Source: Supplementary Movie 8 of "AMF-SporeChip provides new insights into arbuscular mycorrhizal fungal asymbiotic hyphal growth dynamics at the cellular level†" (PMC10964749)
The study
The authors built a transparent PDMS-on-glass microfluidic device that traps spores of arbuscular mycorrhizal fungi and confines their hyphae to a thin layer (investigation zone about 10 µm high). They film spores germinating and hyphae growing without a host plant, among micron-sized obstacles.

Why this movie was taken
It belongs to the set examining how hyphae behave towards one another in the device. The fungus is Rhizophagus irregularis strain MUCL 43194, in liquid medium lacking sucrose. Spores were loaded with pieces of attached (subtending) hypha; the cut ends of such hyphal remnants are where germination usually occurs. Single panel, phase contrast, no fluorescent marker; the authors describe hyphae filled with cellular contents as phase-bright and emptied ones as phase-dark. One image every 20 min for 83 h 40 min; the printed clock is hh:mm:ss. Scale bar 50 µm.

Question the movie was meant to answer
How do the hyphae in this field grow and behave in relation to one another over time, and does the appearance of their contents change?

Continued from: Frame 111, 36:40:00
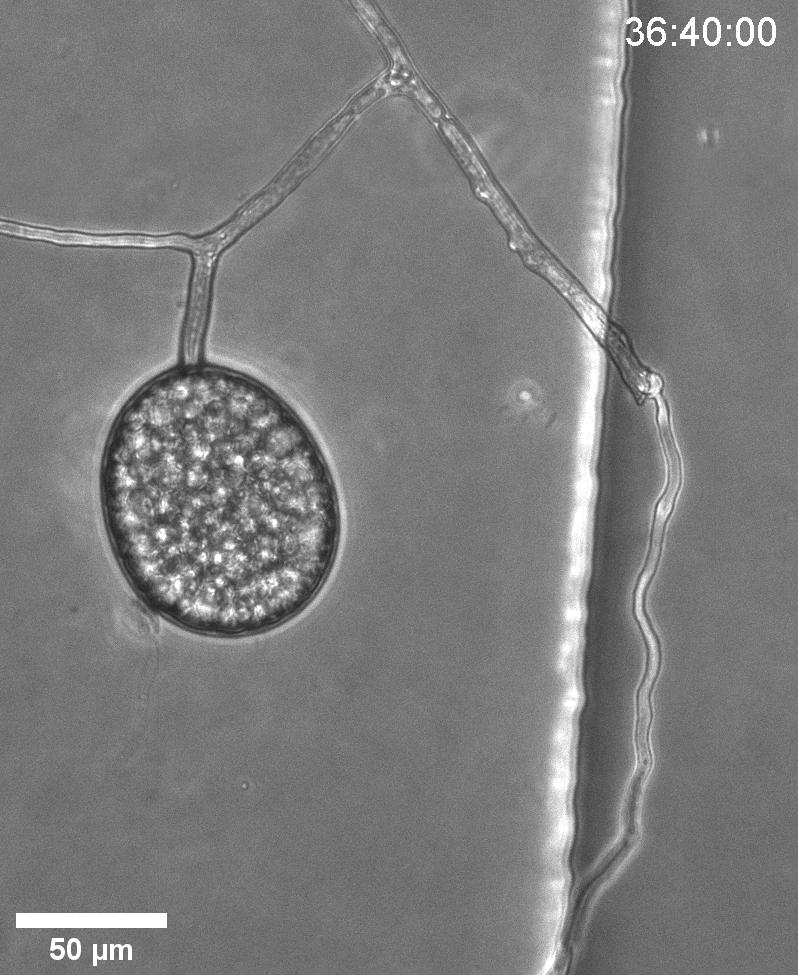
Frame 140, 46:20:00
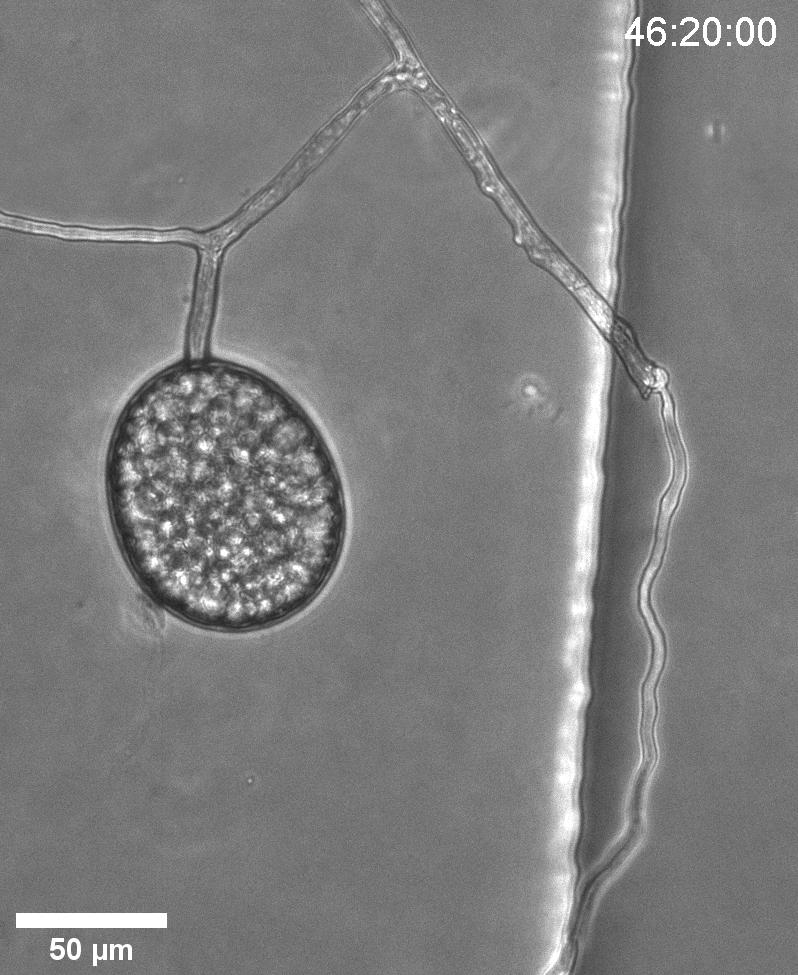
The fungus stays in its growth plateau for another 9 h 40 min while small bodies keep accumulating inside the old network. At the junction of the spore's granular branch with the stump hypha, the cluster of round bodies has grown from a compact group to a looser one spread across the junction. This is clearest from about 43:00, and similar bright beads now line the adjoining part of the stump hypha. Lipid droplets gathering there, or small vacuoles forming as cytoplasm ages, would both fit; phase contrast cannot separate them.

Small droplets still show up in the subtending hypha, at different heights, until about 41:40, and none is distinct from 43:00 on. That is occasional traffic rather than a lodged store, with direction unreadable at this sampling. The spore keeps its size and dense globules, arguing against large-scale use of its reserve.

No tip emerges from the spore, branches or stump. The runner remains attached to the stump's bud, and its shaft brightens and dulls slightly without a lasting emptied segment, leaving cytoplasmic exchange unproven.

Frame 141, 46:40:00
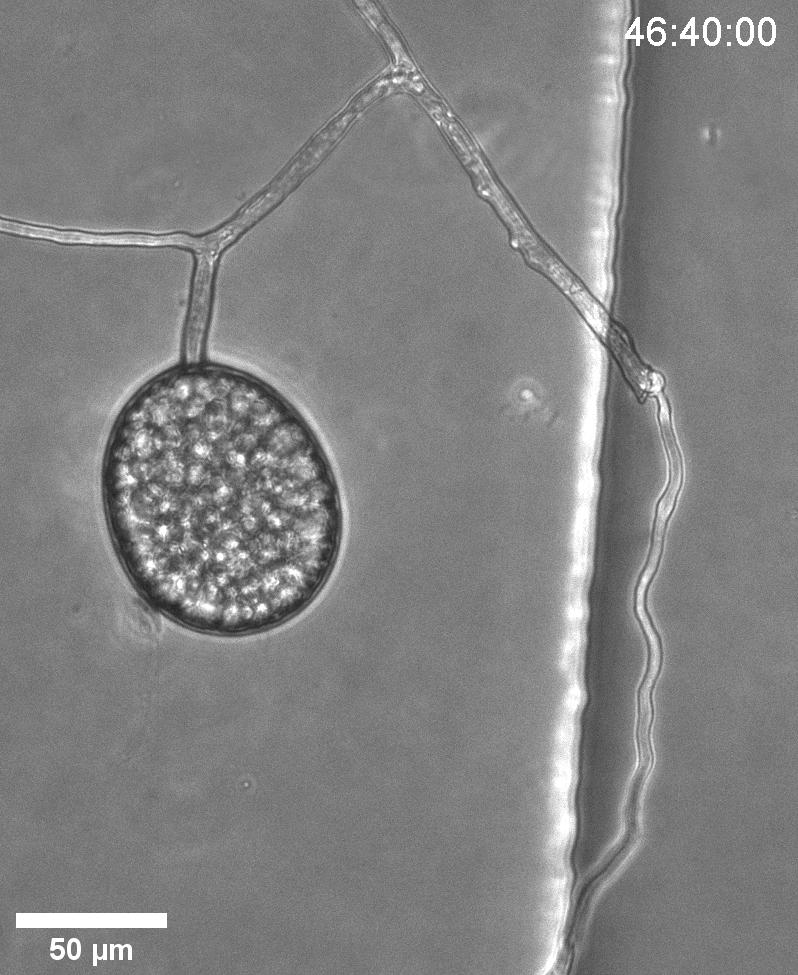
The fungus did not visibly grow or empty any segment in these 20 minutes. The spore, its hyphae and the chamber wall all shift together by a few micrometres or less, which is stage drift, and no tip emerges from the spore, the branches or the stump.

The cluster of round bodies where the granular branch meets the stump hypha is still there, with only slight changes in the arrangement of individual bodies. They therefore seem to be held at the junction, rather than swept through by sustained flow, though small particles could still pass between them. The subtending hypha again shows no distinct droplet, so its loss was not just a single-image lapse. The spore's larger globules can mostly be matched between the two times, giving no sign of its probable lipid reserve being drawn down. The runner stays phase-bright and attached at the stump mouth, which again leaves exchange through that contact untested.

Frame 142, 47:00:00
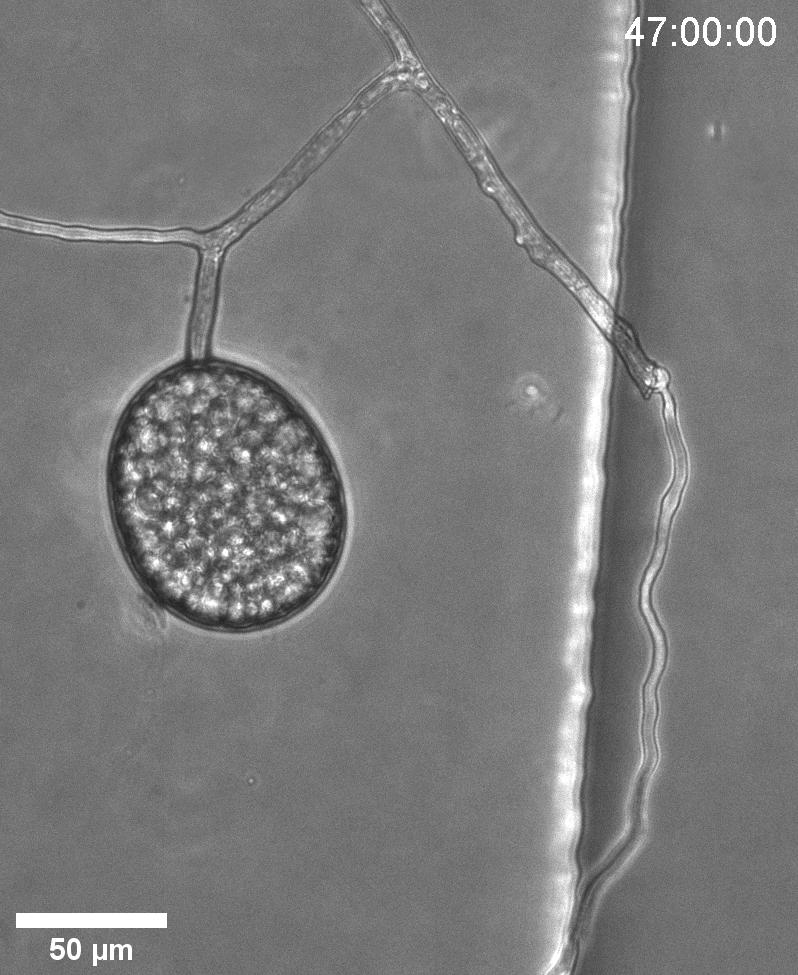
The fungus remains in its plateau, with no visible growth in these 20 minutes: no tip emerges from the spore, its subtending hypha, the branches or the stump. The spore, hyphae and chamber wall shift together, so the apparent displacement is stage drift.

Inside the spore, most of the larger globules can be matched one to one and only the fine texture between them differs, so the probable lipid reserve is not being drawn down at any detectable rate. At the junction of the granular branch with the stump hypha, the round bodies are still held in place, though individual ones look slightly rearranged. Local jostling in living cytoplasm or a small focus change would both explain that.

The runner stays phase-bright and keeps its bends and its contact with the stump mouth. It is neither emptying nor withdrawing, but whether its contents are continuous with the old hypha remains unresolved.

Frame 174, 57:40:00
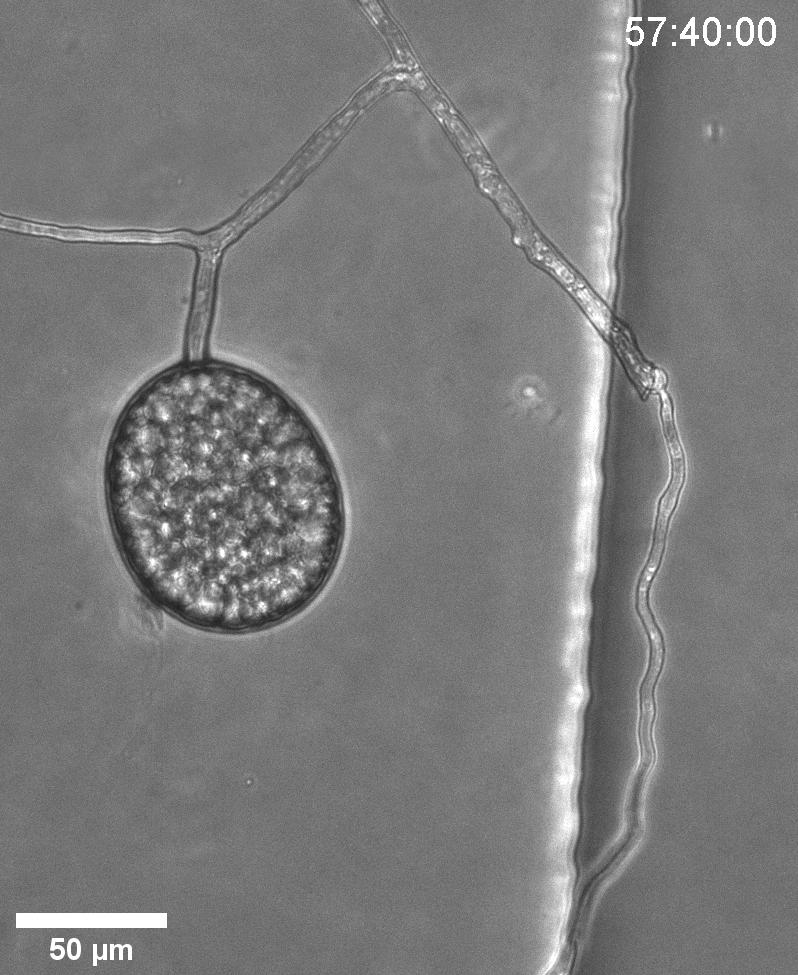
The fungus still adds no new hypha, but late in these 10 h 40 min the runner's contents change abruptly. Its shaft stays smooth and phase-bright through 57:00. Twenty minutes later, most of its length from near the stump's bud is duller between its walls and carries scattered bright bodies, while the stretch toward its unseen origin is still smooth. The cytoplasm has probably thinned, leaving lipid droplets or other organelles visible. A change over roughly 100 µm within one interval is too sudden for slow ageing; withdrawal toward the unseen origin or a sudden collapse of the cytoplasm would fit better.

Over the preceding hours, beads have become more prominent in the stump hypha, and by 57:40 bright granules crowd its last stretch before the chamber wall, while the cluster at the branch junction looks less conspicuous. Material is therefore probably moving along the old hypha toward its bud, though no bead can be followed across the contact.

The spore keeps its size and most large globules. Its somewhat duller interior could be focus, so substantial use of its reserve is still not shown.

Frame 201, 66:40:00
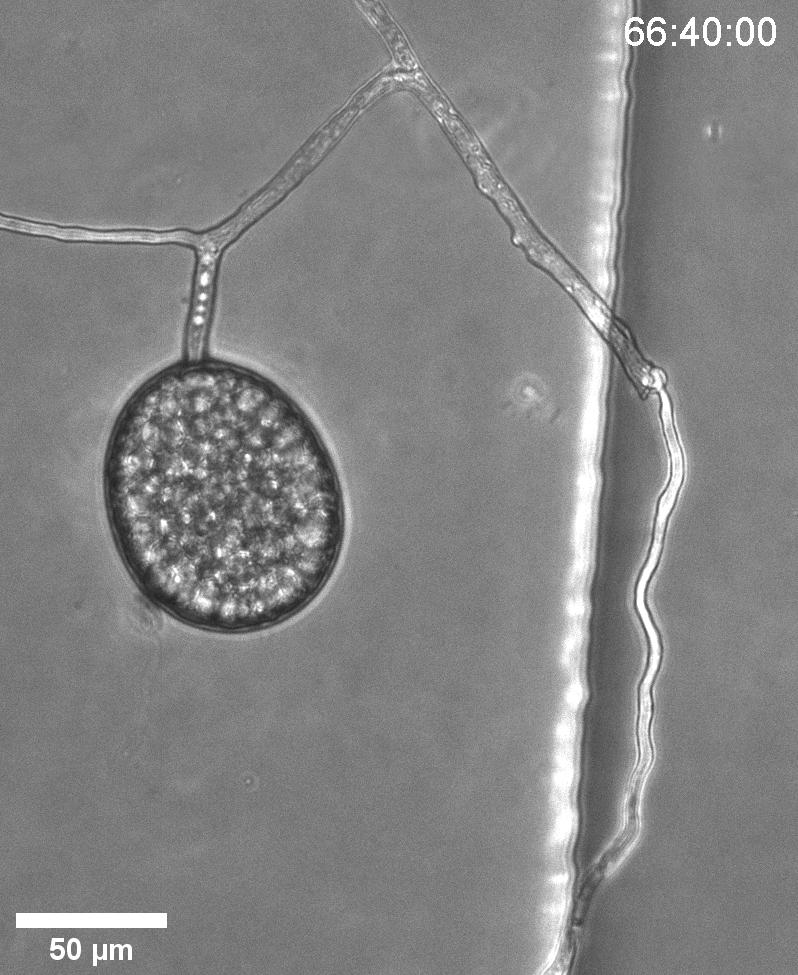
The fungus breaks its plateau: the runner loses most of its dense contents, then is refilled from the stump side. The far part of the runner, still smooth at 57:40, turns dull and granular at 58:20, an hour after the rest, and a bright cross-band that could be a new septum appears partway along. The order suggests withdrawal toward the unseen origin. Bodies left in the shaft then keep their places for hours, so that cytoplasm was no longer streaming.

At 61:20 a phase-bright front leaves the stump's bud and enters the runner. It advances at a steady 30 µm/h, slower than the runner's own tip grew, overruns the stranded bodies and the cross-band, and nears the chamber wall by 66:40. It fills the tube with no second wall visible, which favours cytoplasm reoccupying the emptied tube. AM fungi are reported to repopulate abandoned hyphae by removing septa [PMC12712441]. A new hypha growing tightly inside the old wall would look similar.

The old network is therefore the likely source of this refill, the best sign so far that bud and runner are continuous. Beads have thinned out in the stump hypha. At 66:40 a row of droplets newly appears in the subtending hypha, showing renewed movement of probable lipid, direction unresolved. The spore shows no clear depletion.

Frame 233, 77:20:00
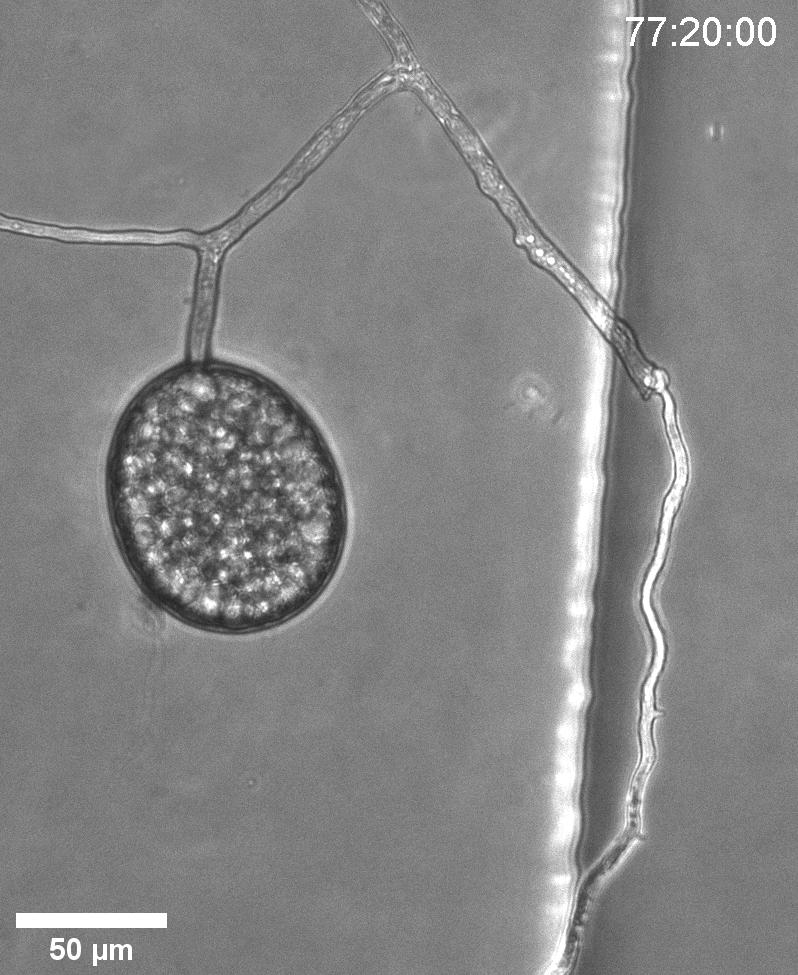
The fungus sends probable lipid droplets through the hyphae around the spore in bursts. At 68:00 a row of droplets joins the granular branch and creeps a few micrometres toward the junction. At 70:00–70:40 large round and elongated bodies suddenly crowd the branch, the junction and the start of the hypha leading out of view. By 71:00 the branch and the subtending hypha have largely cleared, and bright beads line the stump hypha toward the chamber wall. This supports transport toward the stump, though the source could be the spore or another hypha meeting the branch.

A smaller group enters the branch at 72:20 while the subtending hypha is clear and bright bodies lie in the smooth branch at the fork, so that group probably came from there. One body moves toward the junction, stalls midway and fades by about 74:40. The spore neither shrinks nor collapses, so any export is small relative to its reserve.

The runner stays phase-bright over most of its shaft, but its far part remains dark and granular, so the advancing front has largely stalled. Two short side spurs, about 3 µm long, now mark the runner there, one at a sharpened bend; the one nearer the stump began as a slight bump at about 69:00. They may be branch initials, or a hypha inside the old tube pushing through its wall.

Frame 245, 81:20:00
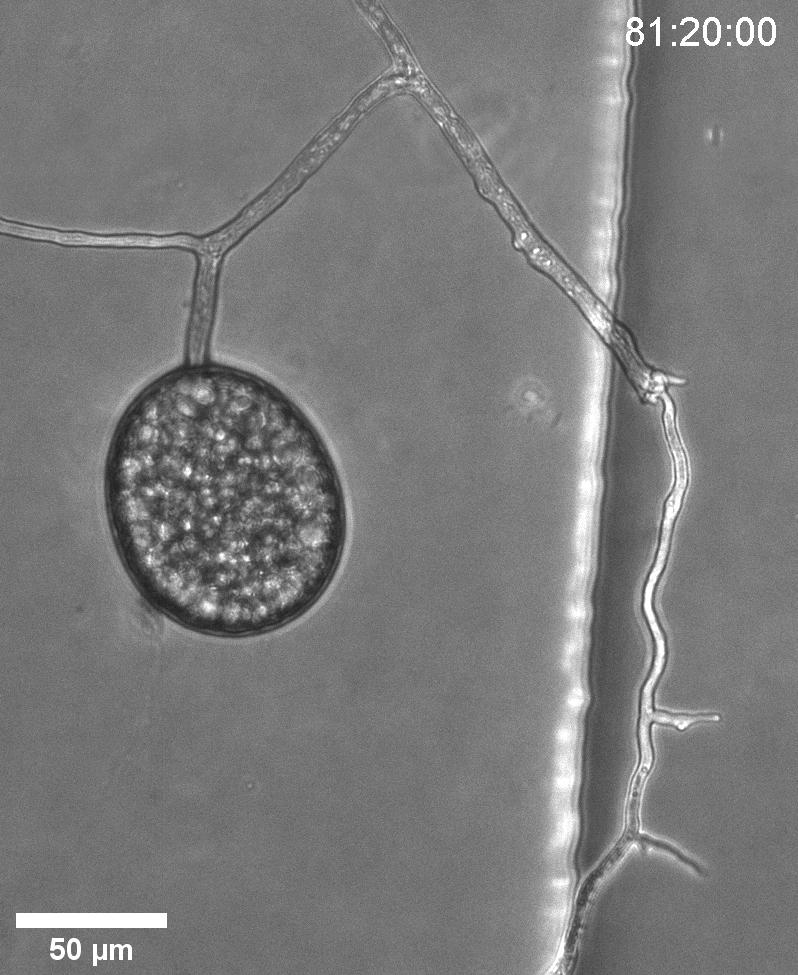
The fungus resumes outward growth by branching, which shows that the two spurs were branch initials. Both lengthen away from the chamber wall into open medium, the one nearer the stump reaching about 21 µm by 81:20 and the farther one about 27 µm, or roughly 5–6 µm/h, much slower than the original runner. The stump's own bud also revives after more than two and a half days of arrest: from 80:40 a slender hypha extends from its outer face, and a second, shorter outgrowth emerges between the bud and the stump rim, beside the runner. Several tips from one cut end is a known habit of R. irregularis during hyphal healing [PMC7989550].

The new tips follow the refill and the droplet bursts, so cytoplasm and lipid delivered through the old network probably support them. The runner's shaft near the stump is somewhat duller and its far part stays dark and granular, so contents may be moving into the side branches. One branch bears a small lateral bulge, and a stub a few micrometres long has formed at the base of the other, possibly further initials. The spore keeps its size and dense globules, so this growth costs little visible reserve.

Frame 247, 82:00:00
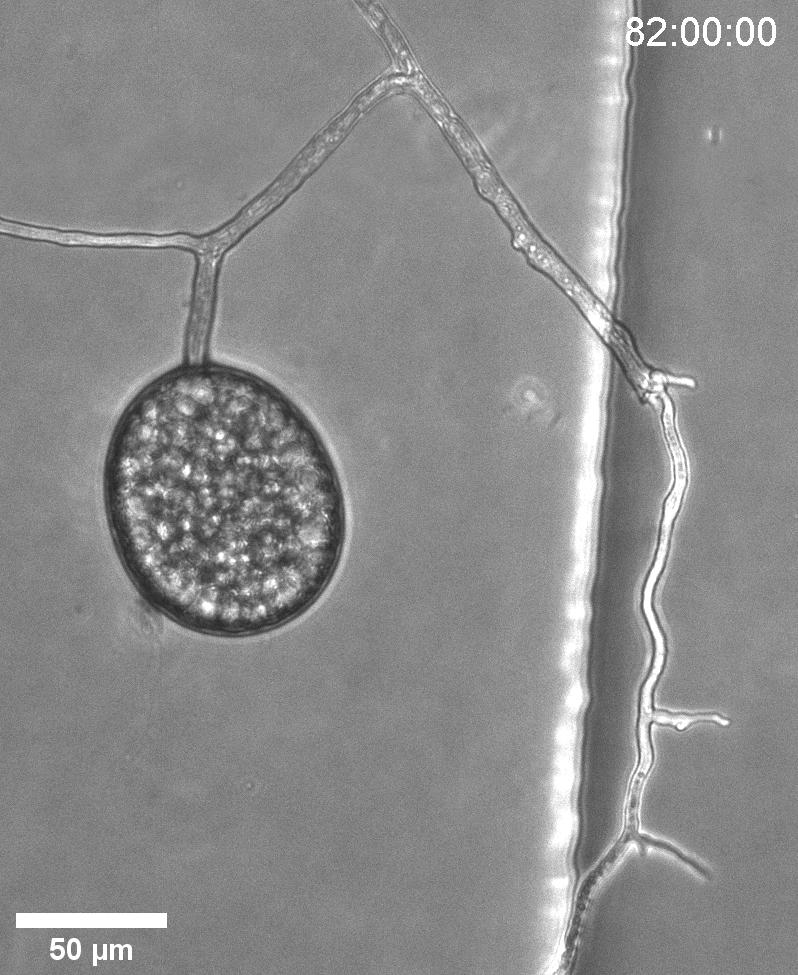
The fungus keeps growing outward from at least four tips, so the renewed branching is sustained. Over 40 minutes the side branch nearer the stump gains about 4 µm, keeping its pace of roughly 5 µm/h, and the farther one 2–3 µm. The hypha from the stump's bud gains about 3 µm, most of it in the first 20 minutes, after which its tip becomes brighter and blunter. The second stump outgrowth also lengthens slightly along the runner's flank. The farther branch is also the duller one and sits on the dark, granular part of the runner, so it may be less well supplied, though with so few branches this is only suggestive.

Neither the lateral bulge on the nearer branch nor the stub at the base of the farther one has clearly lengthened, which gives no support to their being active initials.

The bright beads in the stump hypha near the chamber wall are less conspicuous by 82:00, fitting onward transport or dispersal of lipid, or a slight focus change. The spore and the runner's bright shaft show no clear depletion, so this slow growth is still covered by existing contents.

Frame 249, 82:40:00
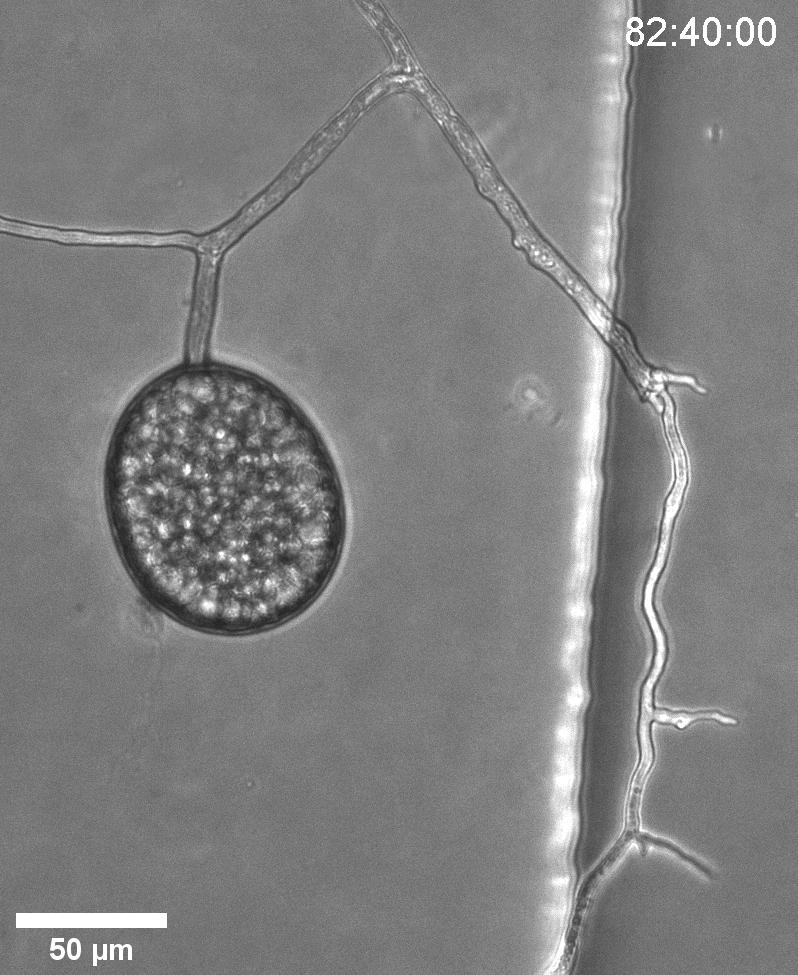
The fungus keeps all its new tips alive, but the fastest growth has shifted to the stump. The hypha from the stump's bud gains roughly 4–5 µm in 40 minutes, now as a thinner tip that bends toward the runner's side, while the nearer side branch gains 2–3 µm and the farther one only about 1 µm. The shorter stump outgrowth extends along the runner's flank. The ranking now runs with distance from the stump, which strengthens the idea that tips nearest the old network are better supplied, although tips also commonly grow in uneven bursts. The bend could be the growing apex reorienting, and with no obstacle visible its cause is unknown.

Round beads, probably lipid droplets, are clear again in the stump hypha before the chamber wall, so their fading in the last note was not a lasting loss. The runner's upper shaft stays phase-bright, whereas the stretch next to the farther branch remains dark and granular. The bulge on the nearer branch still has not lengthened, and the spore shows no visible depletion.

